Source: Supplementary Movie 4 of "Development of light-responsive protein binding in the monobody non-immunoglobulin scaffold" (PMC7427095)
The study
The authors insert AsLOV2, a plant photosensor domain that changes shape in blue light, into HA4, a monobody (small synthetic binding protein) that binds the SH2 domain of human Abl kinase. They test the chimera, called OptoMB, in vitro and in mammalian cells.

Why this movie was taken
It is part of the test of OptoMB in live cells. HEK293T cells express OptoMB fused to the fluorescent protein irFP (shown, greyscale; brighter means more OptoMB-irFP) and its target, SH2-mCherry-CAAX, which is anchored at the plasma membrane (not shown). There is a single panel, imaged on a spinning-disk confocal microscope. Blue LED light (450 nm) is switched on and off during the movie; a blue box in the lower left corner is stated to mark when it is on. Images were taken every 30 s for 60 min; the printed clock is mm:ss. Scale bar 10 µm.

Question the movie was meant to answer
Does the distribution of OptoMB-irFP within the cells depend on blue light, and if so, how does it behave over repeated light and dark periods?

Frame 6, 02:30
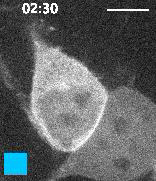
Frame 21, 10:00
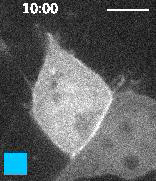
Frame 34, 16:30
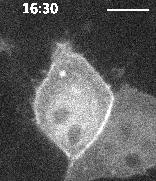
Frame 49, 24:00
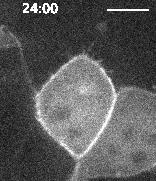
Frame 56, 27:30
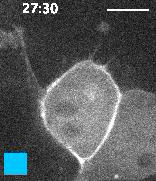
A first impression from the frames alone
The nucleus acts as a slow second reservoir for OptoMB, so one light switch gives a fast and a slow response. Seen: after each light onset (02:30, about 28:00-29:00) the cytoplasm brightens at once while the nucleus stays dim. The nucleus draws level over roughly two to three minutes. After each light-off (16:30-18:30, 42:00-45:00) the sign flips: the cytoplasm around the nucleus dims first and the nucleus stays bright for a few minutes. Known: proteins of this size, or dimers of them, cross nuclear pores slowly. Inference: membrane sequestration drives the nuclear level indirectly, so brief pulses should move OptoMB on and off the membrane while leaving the nucleus nearly unchanged. The tool would then act as a low-pass filter on any nuclear target. The background describes only binding and release, not this second compartment.

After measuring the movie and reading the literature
Released protein reaches the nucleus minutes late
In the one cell filmed, when blue light frees the binding protein from the cell membrane, it fills the cytoplasm within 30 seconds but takes a few minutes to enter the nucleus, and it also leaves the nucleus late after the light goes off.

OptoMB-irFP has three places to be in this cell: bound to its target at the plasma membrane, free in the cytoplasm, or in the nucleus. The first reader said the nucleus lags. It does, in the one responding cell, at 2 of 2 light onsets and 2 of 2 offsets, and the direction held in 18 of 18 placements of the measuring regions at each.

What could not be tested: there is no nuclear marker, photobleaching, size variant, short pulse or second responding cell, so the cause is inferred.

At the first onset the cytoplasm jumped from 82 to 128 grey levels in one 30 s frame while the nucleus went from 90 to 99; the second was similar (85 to 133, against 94 to 101). The nucleus/cytoplasm ratio fell by about 0.3, more than at any other time, and was back near 1.0 within 3-5 minutes. When light ended it swung up to about 1.45, because the cytoplasm emptied first. Raw frames show it by eye; difference images show a nucleus-shaped hole, then a filling.

A neighbour without a membrane ring hardly changed at onset, which argues against light leakage. The reversal of sign argues against a fixed optical effect. Light-driven export, found in some sister OptoNBs, is unlikely because nuclear signal rises in light.

Slow exchange fits far better than instantaneous exchange, but the rate is loose: medians of 0.28-0.73 per minute, and the two offsets differ 2.6-fold. Dark ratios also drifted from 1.06 to 1.22, perhaps from cell rounding. Passive pore transport is likely from size: 63 kDa by sequence, possibly dimeric, against an often-quoted 40-60 kDa limit.

That brief pulses would leave the nucleus nearly unchanged is untested and too strong. Cytoplasmic OptoMB takes over a minute to clear, so the model predicts about a third of the full nuclear response to a 30 s pulse.

The paper does not discuss the lag. Fig. 5c, apparently this cell, shows the dark nucleus after 30 s; Fig. 5d plots only cytosol. No other movie contains cells.

The phenomenon is known. A 2021 study releasing LOV-tethered proteins from mitochondria reported slower nuclear filling and emptying, fitted transport rates, and saw YAP1 pulses that did not change nuclear signal. What remains new is one further example, with OptoMB at the plasma membrane.

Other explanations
1. Uneven cell thickness or out-of-focus light over the nucleus. For: N/C stays above 1 and drifts with cell shape. Against: a static optical effect cannot fall at light on and rise at light off within a few frames. About 0.03 as main cause; likely affects absolute N/C.

2. Focus or drift artefact. For: the cell moves, and the neighbour brightens after about 40 min, overlapping the second offset. Against: changes follow the light in both cycles; the neighbour is steady at both onsets. About 0.01.

3. Blue light changes irFP brightness or leaks into the camera. Against: the neighbour barely changes at onset and the gain spares the nucleus at first. About 0.01.

4. Light-triggered active nuclear export through a sequence created at the LOV junction, seen in some sister OptoNBs even without the membrane target. For: same lab, same LOV domain. Against: absolute nuclear signal rises in light and N/C recovers under continuous light. About 0.02 as main cause.

5. Slow nuclear exchange that is not purely passive (transport or nuclear binding). For: N/C varies from 1.06 to 1.28 between plateaus, and rates differ between transitions. Against: not required, and shape changes confound both. About 0.13, within the 0.93 for slow exchange.

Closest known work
Nearest: PMC8313864 (opened). LOVTRAP release of Zdk-Venus, mCherry, YAP1 and TAZ from mitochondria. It states that nuclear fluorescence rises and falls much more slowly than cytoplasmic, most likely because nuclear entry and exit are slower than release and rebinding. It fits a compartment model for import and export rates, and shows pulses releasing YAP1 into the cytoplasm without changing nuclear signal. Same: light-gated tethering, three pools, nuclear lag, pulse filtering. Different: mitochondrial anchor, other cargo and cell line, LOV domain on the anchor. Left as new: only that OptoMB-irFP released from the plasma membrane behaves the same way, in one cell.

PMC7426870 (opened): sister OptoNB paper with the same membrane assay and iRFP tag; reports unwanted light-triggered nuclear export in some variants. The passages read do not describe a passive nuclear lag.

PMC9437005 (opened): size dependence of passive pore transport; mechanism only.

PMC7614780 (opened): passive nuclear influx and efflux fall with molecular weight and vary with nuclear force.

PMC6821797 (opened): irFP is reported as a dimer.

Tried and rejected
- Membrane traces (left edge and radial): too noisy for kinetics because of filopodia and nearby cells; the radial ratio does fall in light and rise in dark.
- Free-plateau exchange fits: unstable (second offset at its bound with base ROIs; bounds also hit in some light-on placements), replaced by plateaus fixed from later frames.
- One common exchange rate for all four transitions: not supported once ROI placement was varied (medians 0.28-0.73 per min).
- The near-symmetric rates in a check depended partly on ROI choice, so symmetry of entry and exit is not claimed.
- The neighbour as a second test cell: no membrane ring and no light response, so it is only a control, and it brightens late.
- Searches for plasma-membrane versions of this release assay returned no closer paper; absence there is not proof.

